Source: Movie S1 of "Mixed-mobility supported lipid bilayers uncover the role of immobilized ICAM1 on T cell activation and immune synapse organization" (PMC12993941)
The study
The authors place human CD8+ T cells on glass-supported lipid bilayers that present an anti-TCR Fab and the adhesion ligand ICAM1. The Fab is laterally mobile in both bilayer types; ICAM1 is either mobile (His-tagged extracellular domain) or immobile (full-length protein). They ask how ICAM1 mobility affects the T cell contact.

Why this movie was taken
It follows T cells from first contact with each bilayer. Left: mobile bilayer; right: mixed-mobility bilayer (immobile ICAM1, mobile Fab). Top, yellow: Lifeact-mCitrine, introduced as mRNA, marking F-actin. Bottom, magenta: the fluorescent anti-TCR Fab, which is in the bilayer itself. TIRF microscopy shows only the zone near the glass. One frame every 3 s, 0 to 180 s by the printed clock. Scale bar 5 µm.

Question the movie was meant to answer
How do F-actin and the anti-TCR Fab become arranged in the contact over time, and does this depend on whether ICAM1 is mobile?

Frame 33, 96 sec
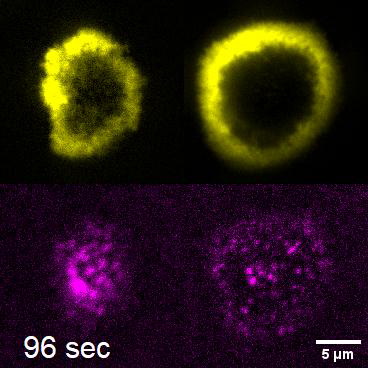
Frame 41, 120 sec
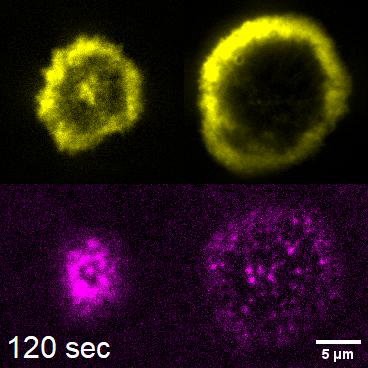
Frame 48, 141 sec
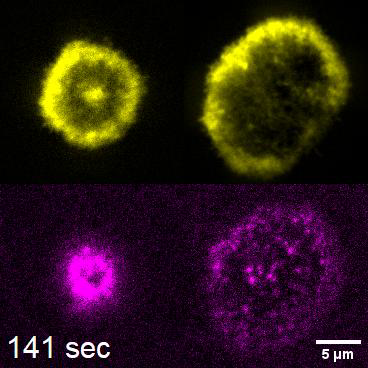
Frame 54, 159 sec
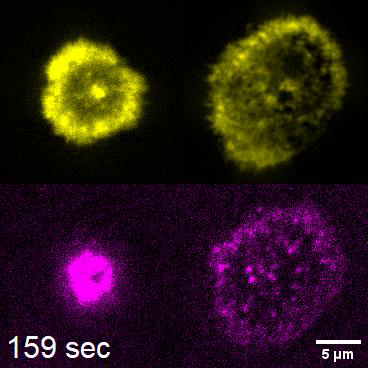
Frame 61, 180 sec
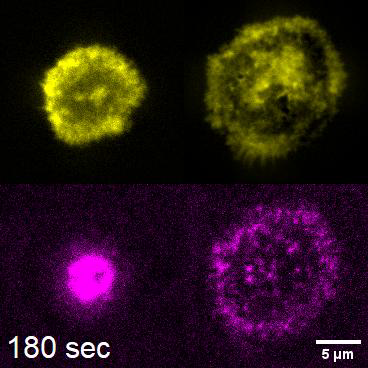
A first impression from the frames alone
A small actin-free hole stays fixed for about 40 s while actin refills around it. Frames: from about 141-144 s one or two small dark holes appear near the centre. The main one is largest near 159 s, roughly 1-1.5 µm wide. It stays within about 1 µm of the same place to 180 s, while mesh, a bright focus and then a broad patch form beside it. Random gaps in a turning-over mesh would be expected to move or fill. The notes mention holes but not this persistence. Established knowledge: cytotoxic T cells secrete granules and dock the centrosome at actin-poor zones of the synapse. Inference: it could be a docking or secretory domain, or a fixed membrane dome. It appears on the side where Fab is not gathered, so a secretory-like zone might form without a central TCR cluster. Raised membrane would look the same in TIRF.

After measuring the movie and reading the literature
Two tiny actin holes linger as actin returns
In one killer T cell on immobile ICAM1, actin returning to the middle of the contact leaves two neighbouring spots, about 1 µm wide or less, empty for 30-45 s before they begin to fill; what makes them cannot be read from this movie.

What could not be tested comes first: there is no membrane, IRM, centrosome or granule signal, and only one cell is filmed while actin refills a cleared contact on immobile ICAM1. The secretory idea is therefore untested, and nothing here extends beyond that cell.

The first reader saw one actin-free hole fixed for about 40 s. The pixels show two, 1.5 µm apart. The upper, prominent at 159 s, is about 0.9-1.3 µm wide and fills by 171-180 s. The lower, about 0.6-0.9 µm, keeps its place within about 0.1 µm (SD) from 135 s and begins filling at 180 s. Drift and late saturation do not explain them. Most dark minima last one or two frames; among the three lasting 13 or more, these two are the only deep ones.

They are not cut into existing mesh. At 90-123 s the whole interior is empty; afterwards actin rises around the sites but not in them. Timing the refill of 2,823 cleared pixels leaves exactly two late patches at low thresholds, and they are these holes. With thresholds scaled to the final level they merge into a broader late region, and the mobile cell also refills in patches. Uneven refilling is thus ordinary; the sharpness and depth here are what stand out.

Neither site is enriched in Fab, and this was so before actin returned. A shift test favours the coincidence (0.001 and 0.015), but it was chosen after looking. Eleven of twelve Fab-poor spots were not clearly actin-poor, and Fab predicts refill time weakly or not at all. Raised or loosely attached membrane would remove both signals and is my leading cause, at only about 35%; Lifeact there was ordinary at 36-75 s. Chance filling is nearly as likely. A secretory site is possible: one of ten fixed 5-min cells has a sharp central gap partly overlapped by perforin. Against it, these holes close before the roughly 6 min docking time in mouse CTL.

The authors report central actin returning, not the holes; Fig. 2D seems to show the pocket, unremarked. Figs 3, 4 and S4 add nothing on it. The nearest paper, PMC5835143, already describes stochastic clearances and warns of membrane artefacts. What remains is a single-cell example of a known kind, with a weak hint about missing TCR engagement. A membrane marker or IRM with a granule reporter, in several cells during refilling, would decide.

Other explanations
1. Secretory or centrosome-docking zone (about 20%), untested: no marker. FOR: centrosomes at the contact in both conditions (Fig. 1G); perforin partly inside a central gap in Ex. 6; granule signal at the synapse within 2 min in primary human T cells. AGAINST: holes close or start to close by 180 s, whereas centrosome docking averages about 6 min in mouse CTL; in Ex. 6 much perforin overlies actin.
2. Chance: uneven filling or stochastic gaps (about 30%). FOR: stochastic clearances independent of granules are documented; the mobile cell also refills in patches; the sites were picked from 210 minima. AGAINST: deep outliers in duration; the pair's Fab shift test ranks 0.001 (frames 25-42) and 0.015 (43-58), but this was post hoc.
3. Organelle pressing on the membrane and excluding Lifeact (about 10%). Untested.
4. Bilayer defect (about 4%). AGAINST: pre-contact Fab at the sites 97th and 18th percentile, early Lifeact ordinary.
5. Drift, saturation, display (about 1%). AGAINST: checks.

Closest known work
Nearest: PMC5835143 (opened by passages): NK and human CD8 T cells; actin mesh with granule-permissive clearances that form and vanish stochastically, independent of granules, and a warning that membrane topography mimics actin depletion. Same: gaps in a central mesh, membrane confound. Differs: antibody-coated glass, nanoscale, no mobile Fab map. Left as new: only that, in one cell on immobile ICAM1, two gaps near 1 µm lasted 30-45 s and lay where Fab was not enriched.
PMC4448150 (opened by passages): central actin loss, centrosome and granule docking at low actin, actin recovery after secretion. Differs: one central zone, with markers, about 6 min.
PMC3172191 (opened by passages): NK degranulation at actin hypodensities; clearances >=750 nm few to none. Differs: larger here.
PMC9184626 (opened by passages): degranulation where LFA-1 pulls; centrosome dispensable. No such hole in passages read.
Abstracts only: PMC3172219, PMC6162341, PMC6405992, PMC12936205.

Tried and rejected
Single-hole tracking jumped between two sites. Low Fab as a general cause: local-box Spearman 0.13 and -0.05, n.s.; refill time vs Fab -0.03, -0.16, -0.19; whole-interior late correlation 0.44 is probably edge-driven. Specificity to immobile ICAM1: not supported, the mobile cell also has late patches under a scaled threshold. Bilayer defect, drift and saturation rejected. Repetition in sm02 not found.

